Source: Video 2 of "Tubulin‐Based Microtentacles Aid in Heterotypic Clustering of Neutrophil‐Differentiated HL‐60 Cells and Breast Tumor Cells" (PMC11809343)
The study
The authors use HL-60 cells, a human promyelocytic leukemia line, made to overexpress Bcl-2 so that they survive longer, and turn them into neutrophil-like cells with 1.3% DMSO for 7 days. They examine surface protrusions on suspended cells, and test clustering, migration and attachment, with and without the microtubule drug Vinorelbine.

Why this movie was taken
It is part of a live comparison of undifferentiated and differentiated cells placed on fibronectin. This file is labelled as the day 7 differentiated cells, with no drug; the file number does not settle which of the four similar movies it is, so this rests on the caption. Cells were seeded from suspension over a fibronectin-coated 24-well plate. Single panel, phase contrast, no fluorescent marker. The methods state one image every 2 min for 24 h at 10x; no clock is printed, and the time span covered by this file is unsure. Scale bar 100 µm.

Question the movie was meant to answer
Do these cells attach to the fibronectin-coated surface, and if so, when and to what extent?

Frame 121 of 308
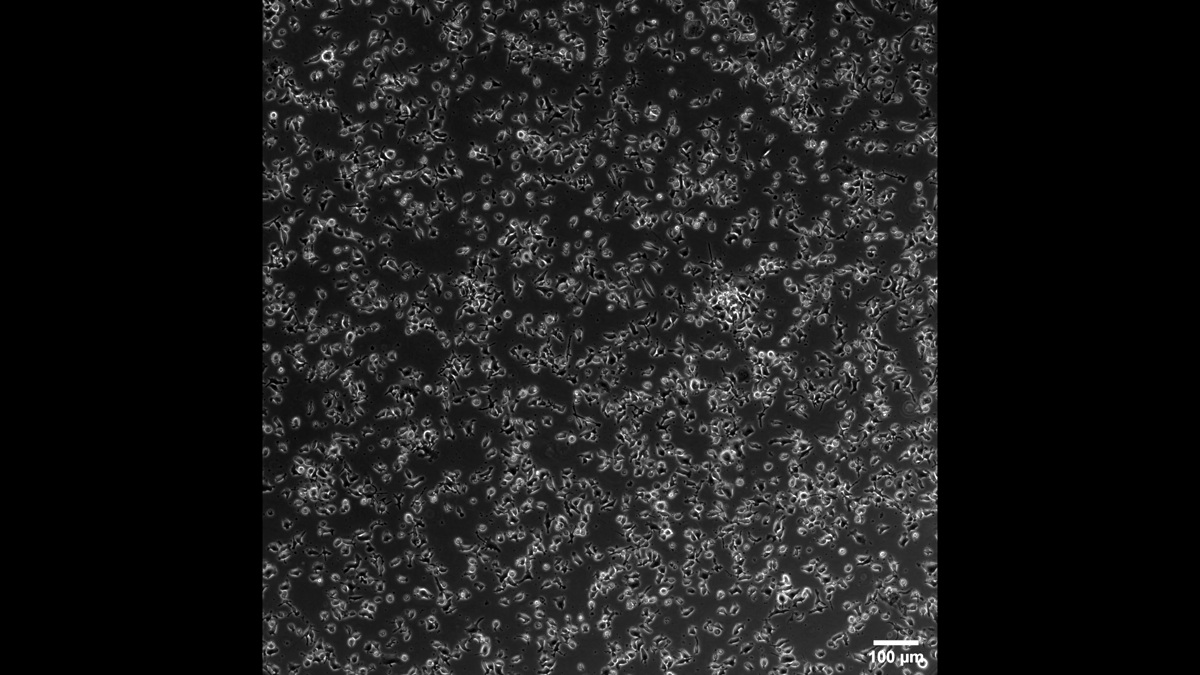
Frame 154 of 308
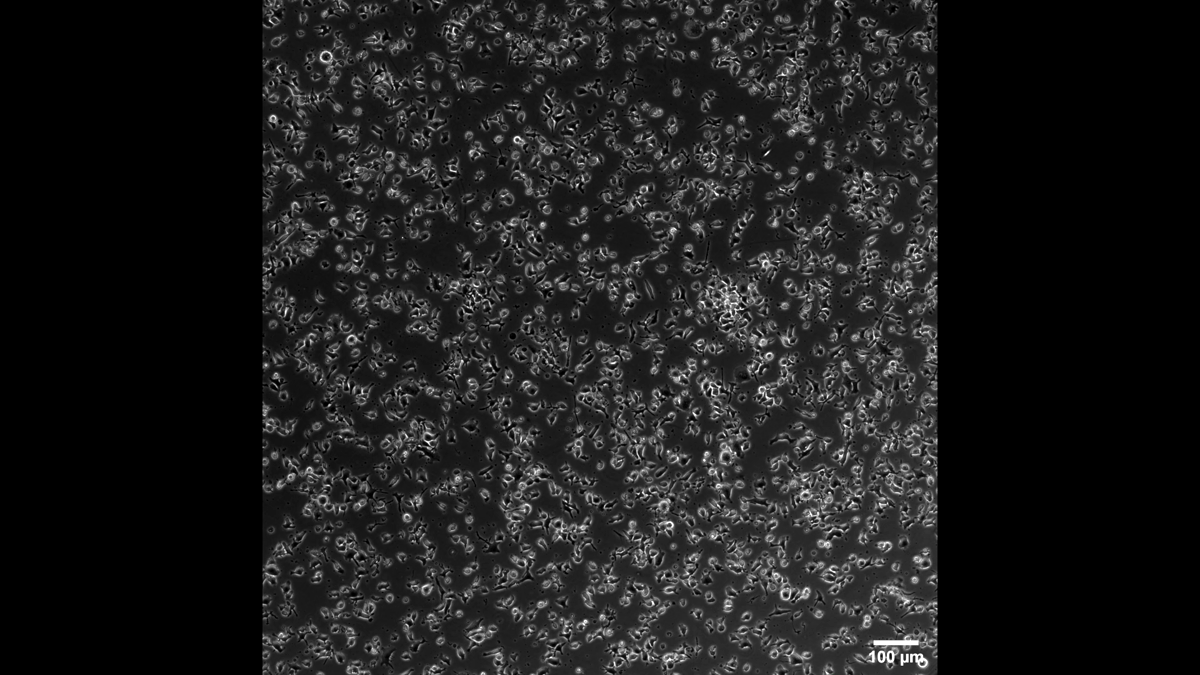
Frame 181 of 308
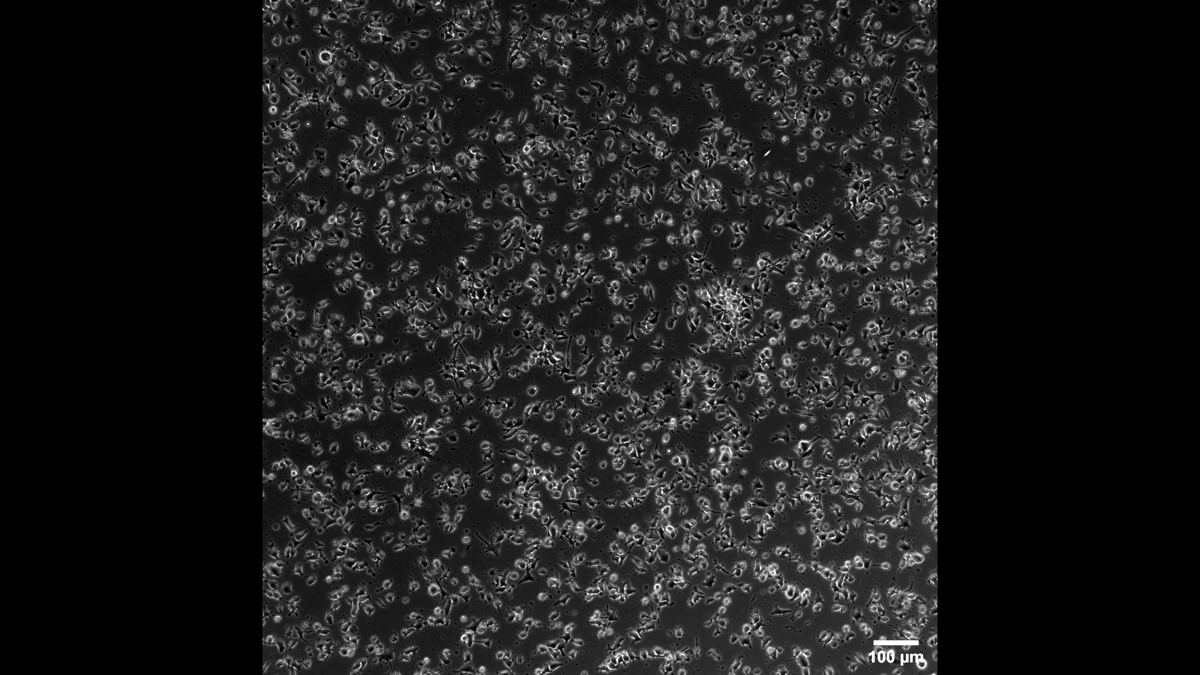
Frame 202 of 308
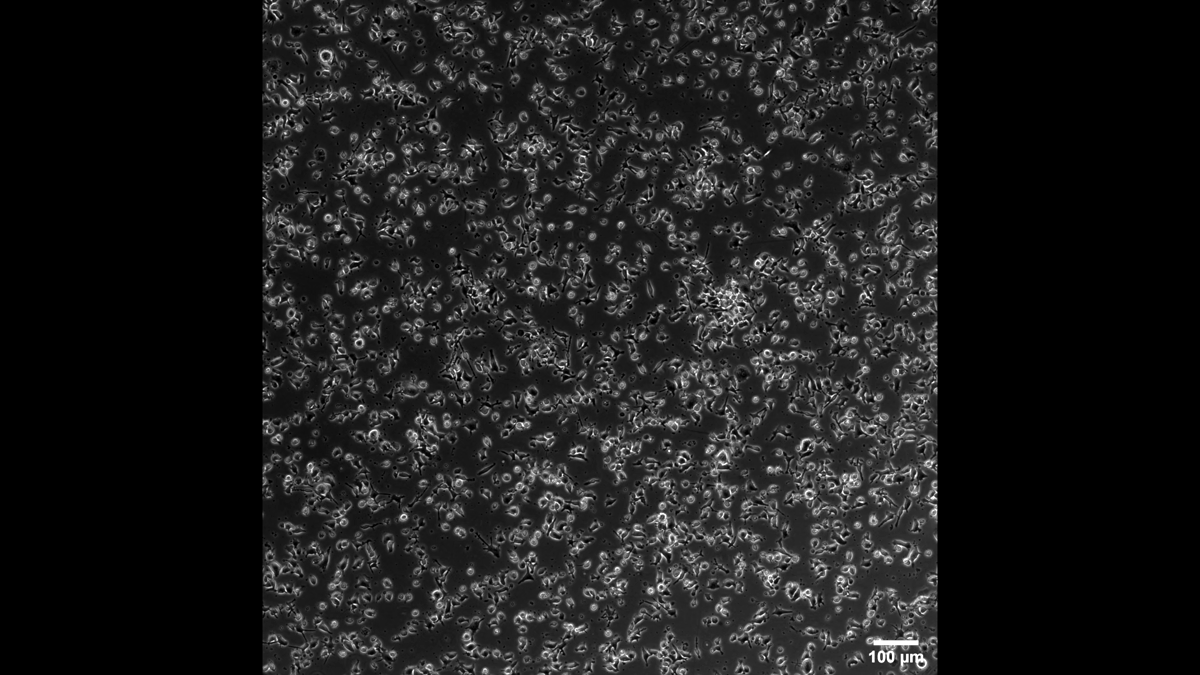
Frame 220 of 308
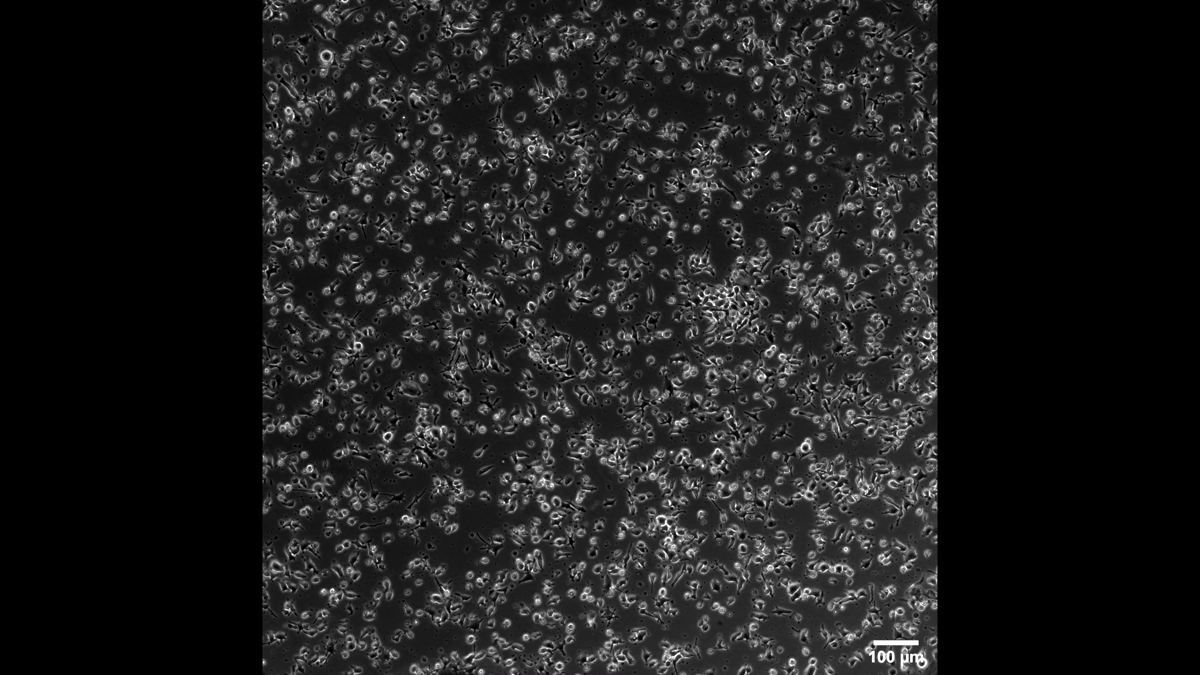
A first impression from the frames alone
Spread cells become mobile first, then partly round up again. Seen in frames: spreading is near its fullest at about frames 121-181. By the notes, local hold between images was highest earlier (about frames 67-85) and falls from about frame 139, while the count of compact, haloed cells rises only from about frame 190, to roughly three times its minimum. Grip, spread area and immobility therefore do not peak together. Inference: integrin turnover may rise before contractile retraction, moving cells from a spread, held state to a faster, more compact crawling state. Ageing, medium conditioning, fibronectin proteolysis by released proteases or phototoxicity could also cause it. The background predicts attachment, not this ordered reversal.

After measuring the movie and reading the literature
Attached neutrophil-like cells move first, brighten later
In both of the two films of untreated neutrophil-like cells on fibronectin, the attached population starts moving again before more of its cells look compact and bright, but nobody has yet shown that order inside a single cell, and the area the cells cover does not clearly shrink.

What this movie cannot say comes first. The proposed sequence, a held cell that loosens and then rounds, was not seen within single cells. Tracks in two movies show no lead or lag between speed and area, and the event search caught 0 rounding events in 301 tracks and 1 in 342. That test had no positive control, so it neither supports nor excludes the idea. Integrin turnover and contraction are untested.

What is seen is a population order. The file holds 103 real images, each shown three times, about 3.4 h if the stated 2 min applies. Local hold peaks at frame 85, displacement is lowest near 103 and compact bright cells are fewest near 139. From the middle to the end of the film, displacement and compact count both rise in 25 of 25 tiles, here and in the PBS movie. Settling ends before spreading, which could fake a lag between minima. Fits with separate decay terms keep the order: compact cells follow displacement by 32-42 frames here and 35-40 in the PBS movie, in 60 of 60 bootstraps at each of three brightness cuts. So the order holds in 2 of 2 drug-free day 7 movies, each one field. Drift is small and dark dots stay sharp.

Several results narrow the claim. The compact count turns up near 139, not 190, and doubles with my standard detector. Covered area is nearly unchanged, 0.546 to 0.542, and in the PBS movie 0.530 to 0.532, so 'round up' means brighter and more compact, not less spread ground. Undifferentiated cells show no compact rise, but their displacement also climbs, 1.23 to 1.56, in 23 of 25 tiles, so part of the mobility rise may be unrelated to spreading. With Vinorelbine, mobility rises and compaction rises weakly; their order is unresolved.

Two coexisting populations are a serious rival: about half of the late compact cells that could be followed back were compact throughout, and a fifth had been clearly below the cut. Mobility does rise in both classes.

The paper plots the overall rise and fall: impedance peaks near 1.25 h and declines, and its text checks h the peak. It does not, where I read, separate movement from shape. Supplementary figure images could not be opened. The nearest external paper opened, PMC9054779, links fibronectin, speed and rounding in the same cell type under heat. What is left is a timed order after seeding, found in a limited search.

My reading is ordinary: attach, spread, crawl, with a later compact minority. Long single-cell tracks with a viability dye would decide.

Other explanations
1. Two subpopulations, compact crawlers increasing beside flat cells, not one cell doing both in turn. Of late compact cells followed back >=8 intervals, 49% of 938 (main) and 51% of 1328 (PBS) were compact throughout; only 20% in each had been clearly below the brightness cut at the earliest steps. Only about half of cells could be followed, with mis-tracks in crowds. For it: substantial; 40%, overlapping with the best explanation.
2. Different early decay times shift the minima. Tested: separate decay terms keep the order in 60 of 60 bootstraps at three cuts in both movies. As sole cause 5%. Correlation may saturate and exaggerate its lead; the displacement lag (32-42 frames) is the safer number.
3. Late arrivals or dying cells. No floating rings in the late crops viewed; late compact patches move 1.6-1.8 px/interval. No viability dye, no cell count. 10%.
4. Light, medium ageing, or protease cleavage of fibronectin. Cathepsin G and elastase degrade fibronectin (PMC3996324); not tested here. The impedance fall without imaging argues against light alone. The small undifferentiated rise would fit a shared medium or plate effect. 15%.
5. Focus or drift. Against: checks. Focus was checked only in the main movie. Under 5%.

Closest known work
Nearest external: PMC9054779 (opened): DMSO dHL-60; fibronectin lowers crawling speed, heat raises speed and produces rounded detached cells that reattach. Same link of grip, speed and rounding; differs in being heat-driven. Left as new: a timed population order after plain seeding, mobility before compaction.
Source PMC11809343 (opened): same cells; plots the reversal in impedance without separating movement from shape.
PMC2892486 (opened): dHL-60 spreading and migration on fibrinogen with fMLP; 30 min spreading assay, bright round vs flat in phase, no later reversal.
PMC7005776 (opened): mouse neutrophil spreading and crawling on ICAM-1, 30 min films; no later reversal in passages read.
PMC3996324 (opened): proteases degrade fibronectin; supports a rival only.
PMC2752192 (search opening only): keratocyte guidance by fibronectin fades after about 10 min.

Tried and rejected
A check gave no output, rewritten as; a check stopped after two movies, finished in a check. Textured-area fraction saturates. Rounding-event alignment: 0 of 301 and 1 of 342 tracks. Fig 5H location in the movie: no distinct match. Supplement figure images: not openable. Footprint as a measure of rounding: nearly flat. Withdrawn from the first draft: that footprint falls in a meaningful way, and that Vinorelbine loses the order altogether (only compact vs displacement is unresolved).

